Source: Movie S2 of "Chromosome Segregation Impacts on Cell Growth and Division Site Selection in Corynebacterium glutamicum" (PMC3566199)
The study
The authors film single C. glutamicum cells over several generations in microfluidic chambers and measure cell length at birth, elongation, division timing and septum position. They compare wild type, a strain expressing DivIVA-mCherry (a label for cell poles and late septa), and parA or parB deletion mutants carrying that label.

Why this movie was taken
It shows the untagged wild-type strain (RES 167), the reference used to check whether the DivIVA-mCherry fusion alters growth. No fluorescent marker is listed for this strain; the frames are greyscale, with dark cells on a grey background, apparently phase contrast (not stated in the paper). Single panel. Cells are held in one focal plane under continuous flow of BHI medium at 30 °C. One image every 5 min for 5 h in total (60 frames). No clock or scale bar is visible in the two frames checked. The small dark dots in the background are not identified.

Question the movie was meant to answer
How do individual wild-type cells elongate, when do they divide, and where along their length?

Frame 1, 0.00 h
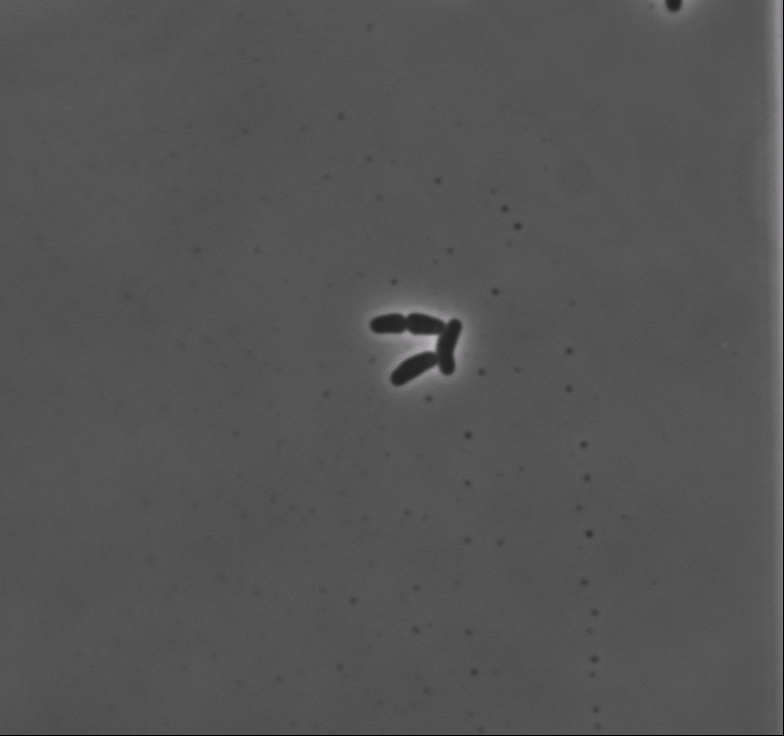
These wild-type *Corynebacterium glutamicum* rods build length at their ends. From other work, this species lacks the MreB machinery that inserts side wall in *E. coli* or *Bacillus*; instead DivIVA gathers at the poles and recruits the cell-wall synthesis machinery there. DivIVA also anchors ParB-bound chromosome origins, linking pole growth to segregation. No Min or classical nucleoid-occlusion system is known [PMC3989709], so how FtsZ finds a division site, and how precisely, is an open question. After the septum closes, daughters typically snap into a V, still hinged at their new poles. The movie will follow elongation, division timing and septum position in untagged cells, the baseline for judging whether DivIVA-mCherry disturbs growth.

The founders form a microcolony of about four rods, touching end to end or end to side, probably siblings left at angles by earlier snapping. Two short cells in line meet at a deep constriction, so they have either just divided or are about to separate. The longest founder bends near its middle, which may mark a septum; its slightly shorter, straight neighbour shows no clear constriction. No cross-wall is visible in either, and untagged DivIVA cannot be seen. The differing lengths suggest cells at different cycle stages; growth itself cannot be judged from one frame.

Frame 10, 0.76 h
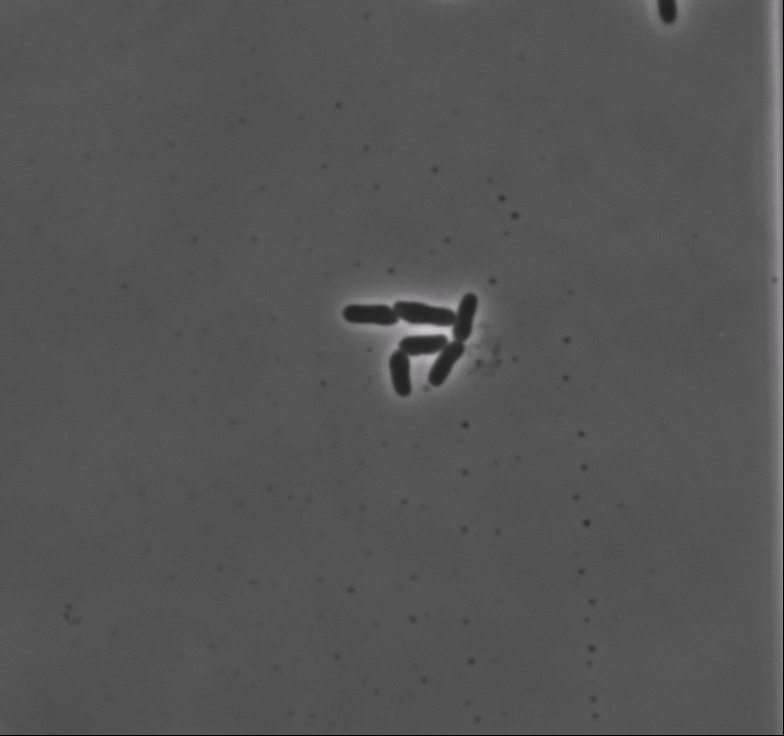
Two of the founders have completed division, while the other two only elongated, so the colony now has six cells at different cycle stages. The bent rod, the longest founder, separated first, between 0.25 and 0.34 h, which supports reading its bend as a septum site. The straight rod followed by 0.42 h, its daughters swinging from one straight axis to roughly a right angle while touching at their new poles. It showed no obvious constriction beforehand, so a cross-wall probably already divided it inside a continuous outer layer. In other work on this species, daughters snap apart within about 10 ms and stay joined by a hinge, as expected if that layer fractures mechanically on one side rather than being slowly digested [PMC4999543].

Each sibling pair is nearly equal in length, placing both septa close to midcell. The two in-line cells each lengthened by roughly half without dividing, so they were probably newborn sisters at the start. Without wall landmarks, the growth cannot be assigned to particular poles.

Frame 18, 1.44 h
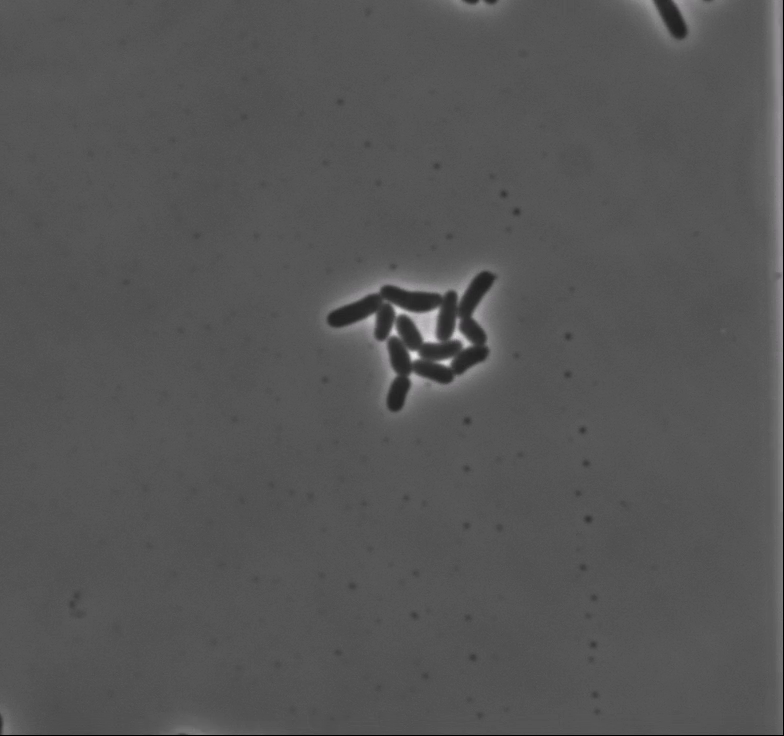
All six cells divided once over this interval, bringing the colony to twelve. The two in-line sisters went first, one by 0.85 h and the other by 0.93 h. A cell from a younger pair followed by 1.19 h, one from the other pair by 1.27 h, and their two sisters by 1.36 h. The younger cells had been born between 0.25 and 0.42 h, so they took about 0.85 to 1.0 h from one separation to the next. Sisters stay only loosely in step, parting 5 to 10 min from one another.

Septum placement is less exact than the first divisions suggested. The second in-line cell and the upright cell each gave one daughter about 1.6 times as long as the other, while the other four split within about 15% of the middle. This scatter is what one would expect from FtsZ positioning without Min, probably guided by the segregating chromosomes, though neither is visible here. Both long and short daughters of the in-line cells kept elongating, so a small birth size does not halt growth. Several new pairs swung to sharp angles, again consistent with hinged snapping, and the chain is folding into a cluster.

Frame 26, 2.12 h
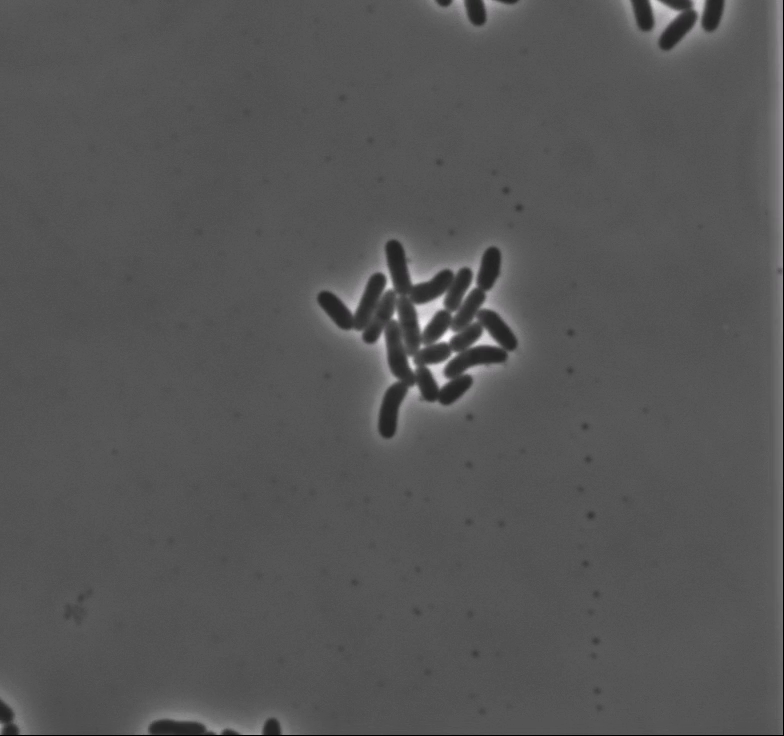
Division this round has gone preferentially to the cells that were already longest. Six of the twelve divided, bringing the colony to eighteen. The three longest rods all divided, the outermost by 1.78 h, the bowed one by 1.95 h and the upright one by 2.03 h, while the two shortest elongated to nearly one and a half times their length without dividing. A small newborn therefore seems to grow further before its septum splits, which would limit the size scatter left by uneven division. Age does not explain this: the long upright rod was among the last born, at 1.36 h, yet divided after only about 0.7 h, while its short sister has not. The outermost rod took about 0.85 h, within the earlier range.

Septum position still varies: the bowed rod gave one daughter about a fifth longer than the other, while a rod on the opposite edge split almost equally. Both pairs were sharply angled by 2.03 h, consistent with the snapping described earlier. Elsewhere one rod's daughters stayed nearly in line, so a wide swing does not accompany every separation.

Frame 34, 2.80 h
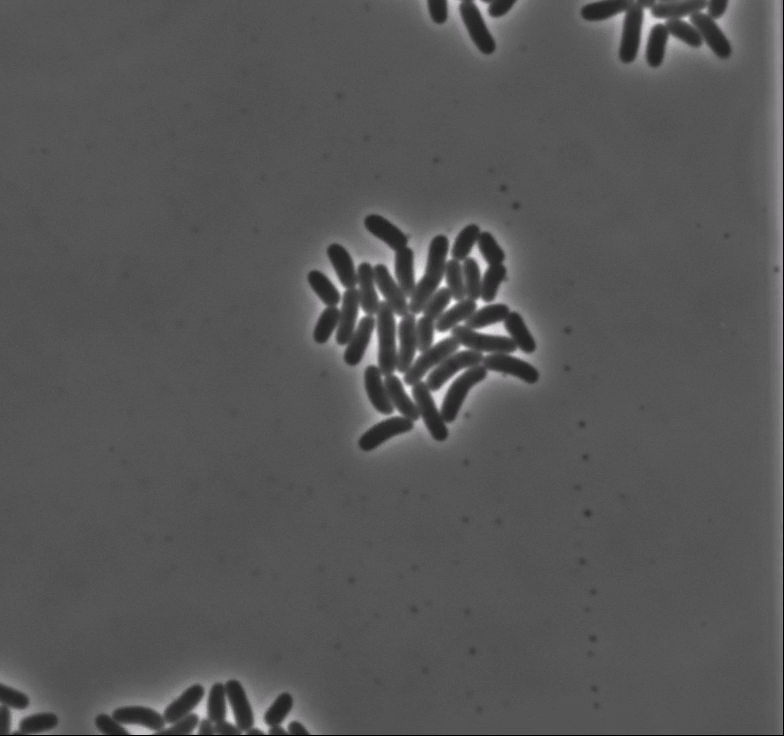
Growth stays vigorous: 13 of the 18 cells divided, giving 31. Divisions were spread over the interval rather than synchronous. The bowed rod at the right and a central rod separated by 2.20 h, the curved outlying rod and two rods just inside it by 2.29 h, several edge cells between 2.54 and 2.71 h, and the topmost rod by 2.80 h. Interior cells divided too, so crowding does not yet seem to limit nutrient supply.

The size dependence holds. Several cells that were among the shortest at 2.12 h, including the pair at the lower edge, spent the whole interval elongating about 1.6- to 1.8-fold without separating. That corresponds to a length doubling of about 50 to 60 min, matching the earlier cycle times. The short sister of the upright rod finally split by 2.63 h, about 1.3 h after its birth, roughly twice as long as its longer sister had taken.

The topmost rod was still straight at 2.71 h, then sharply angled one image later, with nearly equal daughters, again supporting hinged snapping. These swings fold the siblings alongside each other, and several elongating rods are now curved, probably because neighbours block their growing ends.

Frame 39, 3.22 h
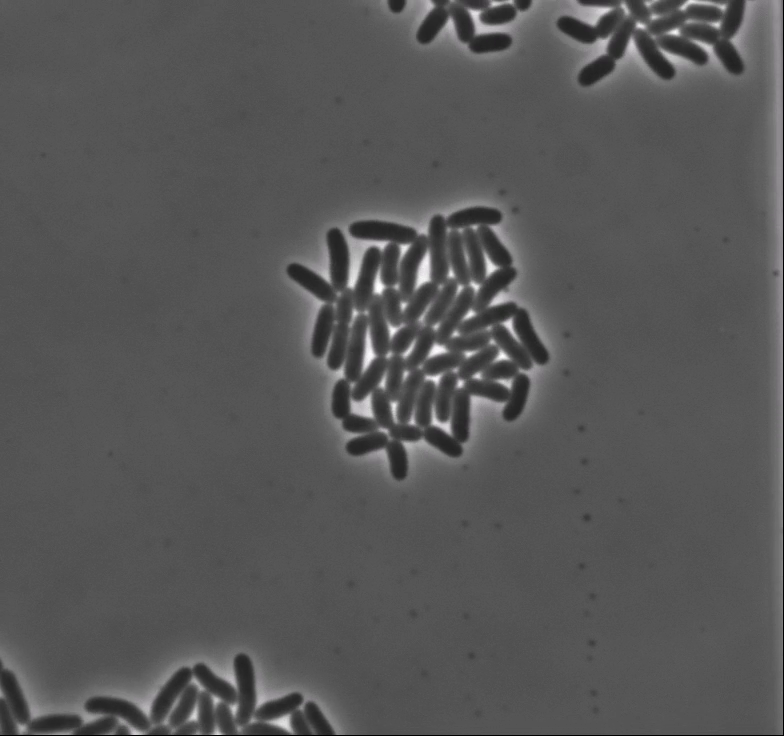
The colony is still growing at full pace: it now holds about 45 cells, up from 31, so nearly half of the cells divided while the rest elongated. Several long interior rods and the outlying curved rod separated by 2.97 h, the last snapping to roughly a right angle with a somewhat shorter inner daughter. The two lower rods that had lagged last interval followed by 3.05 h, about 1.1 h after their birth. Small cells therefore delay division rather than skip it, which supports the size dependence. Three lower-edge cells born near 2.29 h then split in turn, two by 3.14 h and one by 3.22 h, after about 0.85 to 0.95 h.

Recent newborns at the upper edge lengthened about 1.3- to 1.4-fold without dividing, again fitting a doubling time near one hour. One of them tipped over progressively across several images until it lay along the colony margin. This slow turning differs from snapping and probably reflects pushing by elongating neighbours, which are also packing into side-by-side rows.

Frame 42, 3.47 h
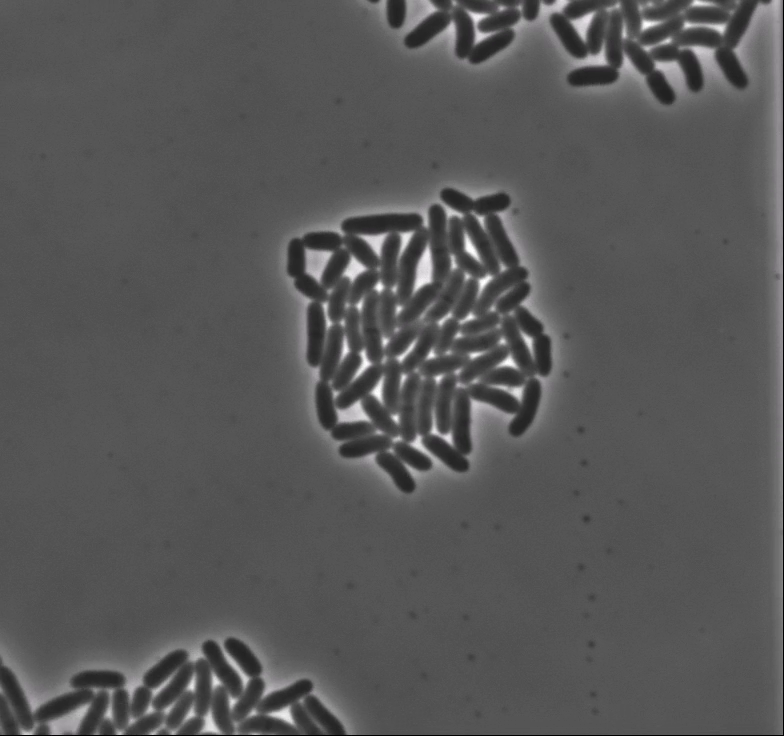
The colony keeps growing at about one doubling per hour. Roughly nine of about 45 cells divided in this quarter hour, giving about 54, close to what that rate predicts. Divisions remain staggered: an interior rod near the upper left separated by 3.31 h, four more at both flanks by 3.39 h, and the topmost, outlying and two deeper rods by 3.47 h. Several pairs of daughters were sharply angled within one image of looking like a single rod, as in earlier snaps. Neighbouring colonies are dividing too, so growth is not peculiar to this lineage.

The long rod lying along the upper margin lengthened about 1.2-fold without separating while several shorter cells split. Length alone therefore does not set the moment of separation; this rod was born long and is only about 0.7 h old, younger than most dividing cells so far. At the lower edge, two recent daughters elongated and closed from about a right angle to roughly 60° over several images, probably because growth and neighbour pressure pivot them after separation.

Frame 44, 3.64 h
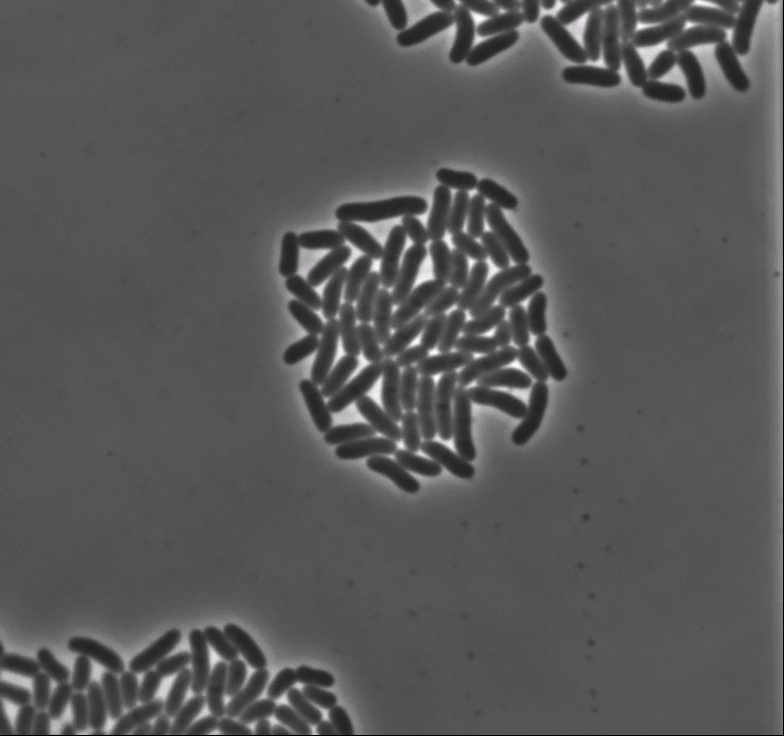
Division continues without slowing: at least eight cells separated in these ten minutes, bringing the colony to a little over 60 where crowding allows a count. By 3.56 h a left-flank rod snapped to about a right angle with near-equal daughters, and two upright rods near the top split. By 3.64 h a right-flank rod and several interior ones followed. The bent rod beneath the long margin cell divided very unevenly, leaving one small daughter, again showing loose septum placement.

At least two interior rods carried a faint dark transverse mark before separating near it, by 3.64 h. These marks are probably septa, seen where cells lie packed together. At least one neighbouring rod now shows a similar mark.

The long margin rod grew about another seventh without separating. It is about 0.85 h old, still within the range of earlier cycles, so it is long mainly because it was born long, not because its division is overdue. The topmost sisters parted and swung, probably because cells elongating below pushed them outward.

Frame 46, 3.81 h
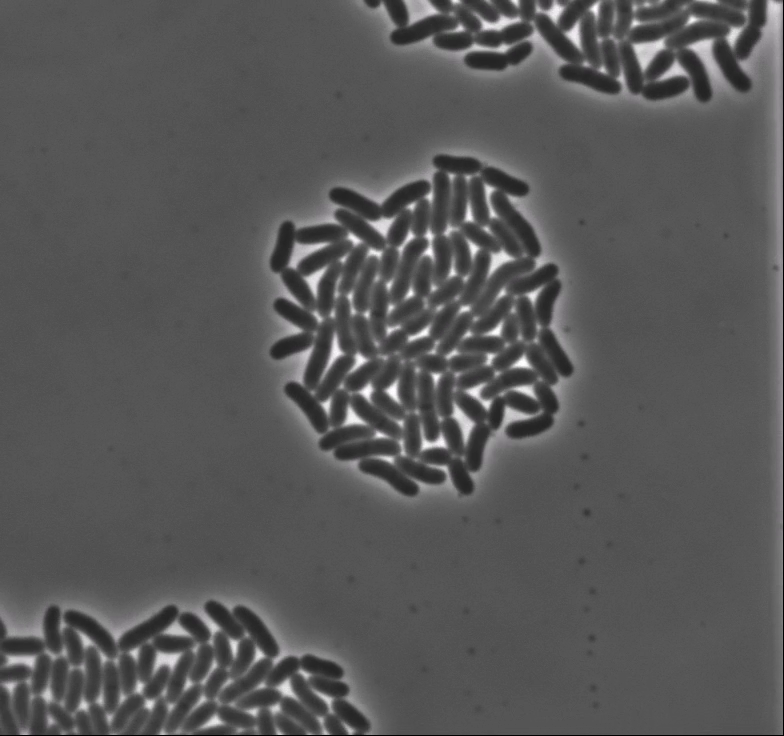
Roughly ten or more cells separated in these ten minutes, taking the colony past 70 where cells can be resolved, so wild-type growth shows no sign of slowing. The long margin rod divided by 3.73 h, snapping from a nearly straight axis into a shallow V. It had been born by 2.80 h, so its cycle of about 0.93 h was ordinary. Its near-equal daughters are longer than most newborns because it started long, as expected if cells add a similar length each cycle rather than divide at one fixed length.

On the right flank, a curved rod gave a short and a longer daughter, the longer swinging into the gap beside the colony. By 3.81 h two lower-edge rods had snapped sharply, whereas a central rod's daughters stayed almost in line, probably because packed neighbours resist the swing.

Two rods with faint transverse marks at 3.64 h have now split close to them, strengthening the septum interpretation. Similar marks in at least one undivided interior rod suggest further separations soon.

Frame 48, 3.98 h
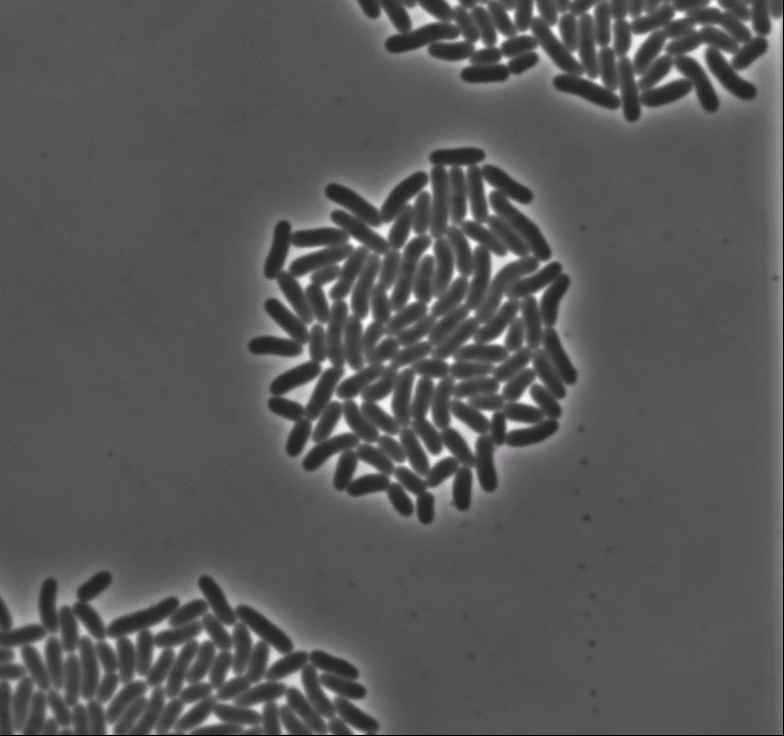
The colony is still near its one-hour doubling: at least nine cells separated in these ten minutes, taking it past roughly 80. By 3.90 h a long lower-edge rod had snapped into a sharp V, a right-flank rod had split, and a left-flank rod sent one daughter into the gap between two outer cells. By 3.98 h another left-flank rod had formed a right-angled pair, and two neighbouring lower-edge rods, already bent near midlength, had each divided. Their daughters swung outward, extending the colony margin.

A marked interior rod kept its dark transverse line at 3.81 and 3.90 h, then parted there by 3.98 h, its daughters askew. The septum is therefore probably built several minutes before the outer wall gives way, so separation times lag septation. Faint marks now appear in other undivided interior rods.

The topmost rod lengthened about 1.1-fold without dividing, matching the colony's doubling rate.

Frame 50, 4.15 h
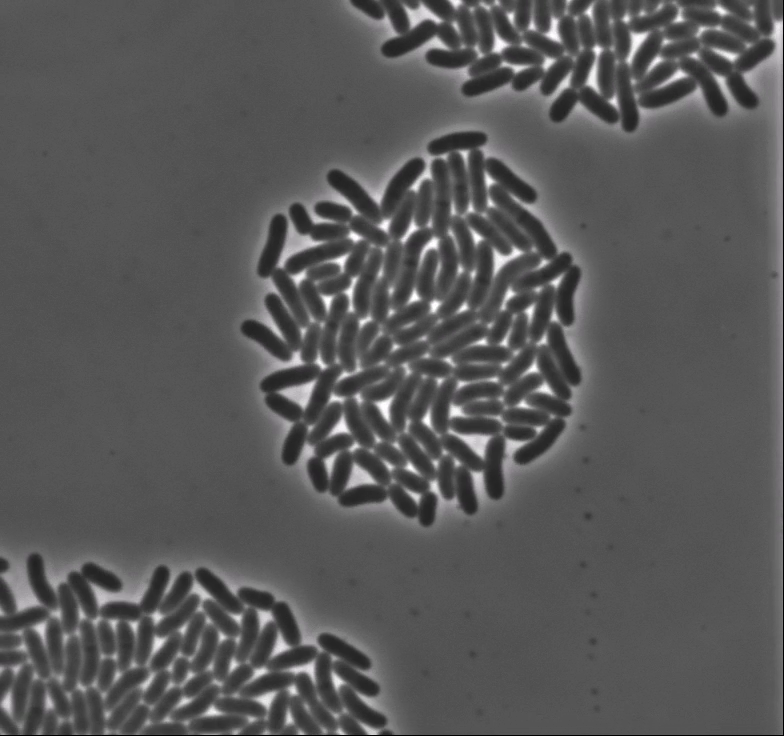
The colony keeps dividing asynchronously: at least five cells separated in ten minutes. A one-hour doubling predicts about ten, but crowding hides some splits, so this need not mean slowing. By 4.07 h a bowed lower-edge rod had snapped to a sharp angle, and a rod just inside the left flank had split. By 4.15 h two adjacent upper-left rods had both divided, one with a clearly shorter outer daughter, as had a right-flank interior rod. Both neighbouring colonies also produced sharply angled pairs.

A short upright cell on the lower right swung almost flat, mostly between 4.07 and 4.15 h, without dividing, as adjoining rods shifted. Crowding can therefore turn a cell about as fast as snapping, so rotation alone does not prove division.

The topmost rod grew nearly another tenth, still unsplit. Dark marks persist in a few undivided upper rods, but one seems to carry two, so some may be inclusions, probably polyphosphate, rather than septa.

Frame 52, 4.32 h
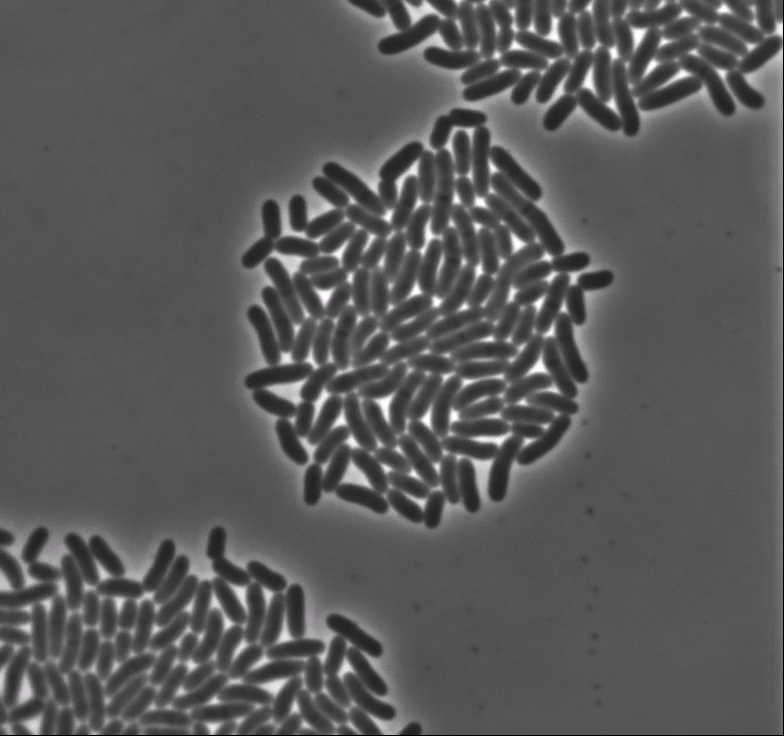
Division remains staggered and brisk: at least nine cells separated in these ten minutes, so the smaller visible count last interval probably did not mark a slowdown. By 4.24 h a long upper-left rod and two interior rods had divided. By 4.32 h the topmost rod had finally snapped, about 0.85 h after its own birth and within the earlier cycle range. The outer left and curved right-flank rods also snapped sharply into near-equal pairs, sending daughters out into open medium where little resists the swing.

Septum placement still varies. The bowed rod near the top left a short inner daughter, and one upright rod in the top row split into a longer outer and a short inner cell. That upright rod had carried an off-centre dark mark at 4.15 and 4.24 h, and it parted close to it. The mark was therefore probably a septum, with asymmetry fixed before separation. Its neighbour keeps its own mark and has not yet split.

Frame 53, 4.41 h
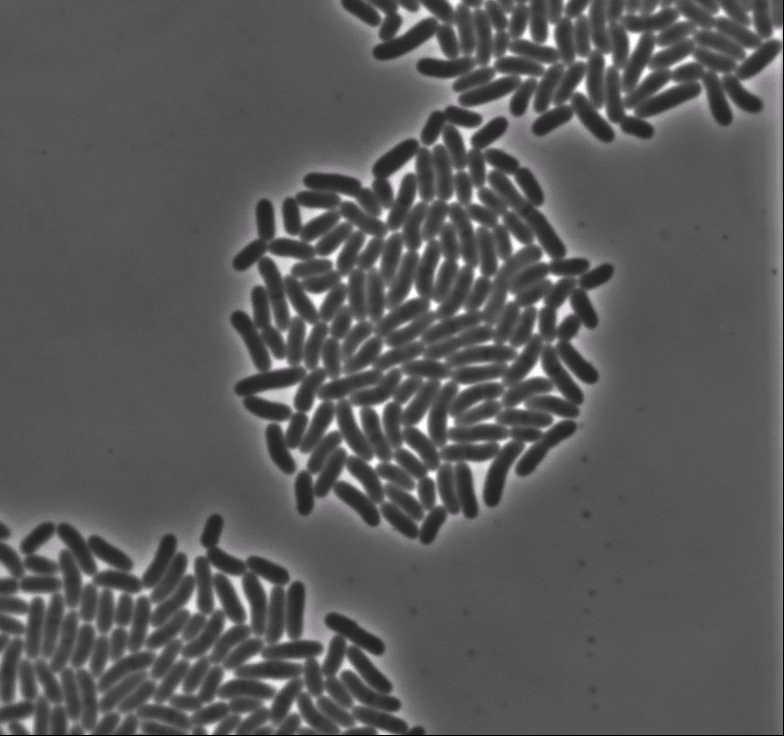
Separations continue briskly: at least nine cells split within about five minutes, against the seven or so that a one-hour doubling predicts for a colony now near 120. With counts this small the difference is within chance, so it shows neither a burst nor faster growth. The long rod near the top that carried a dark mark at 4.32 h has parted close to it, further support for septa forming ahead of wall splitting.

Septum placement remains loose. The long upper-left rod gave an outer daughter about twice as long as its inner sister, and a left-flank rod and a right-flank rod also split unequally. The upper-left and right-flank rods each bore an off-centre dark mark at 4.32 h near where they then parted, so the asymmetry was probably set when the septum formed. Confinement again shapes the outcome: an upright rod at the top edge snapped its outer daughter sharply into open medium, while the left-flank pair stayed nearly in line beside its neighbours. A lower-right edge rod is now kinked and narrowed along its length, so it has probably begun to separate.

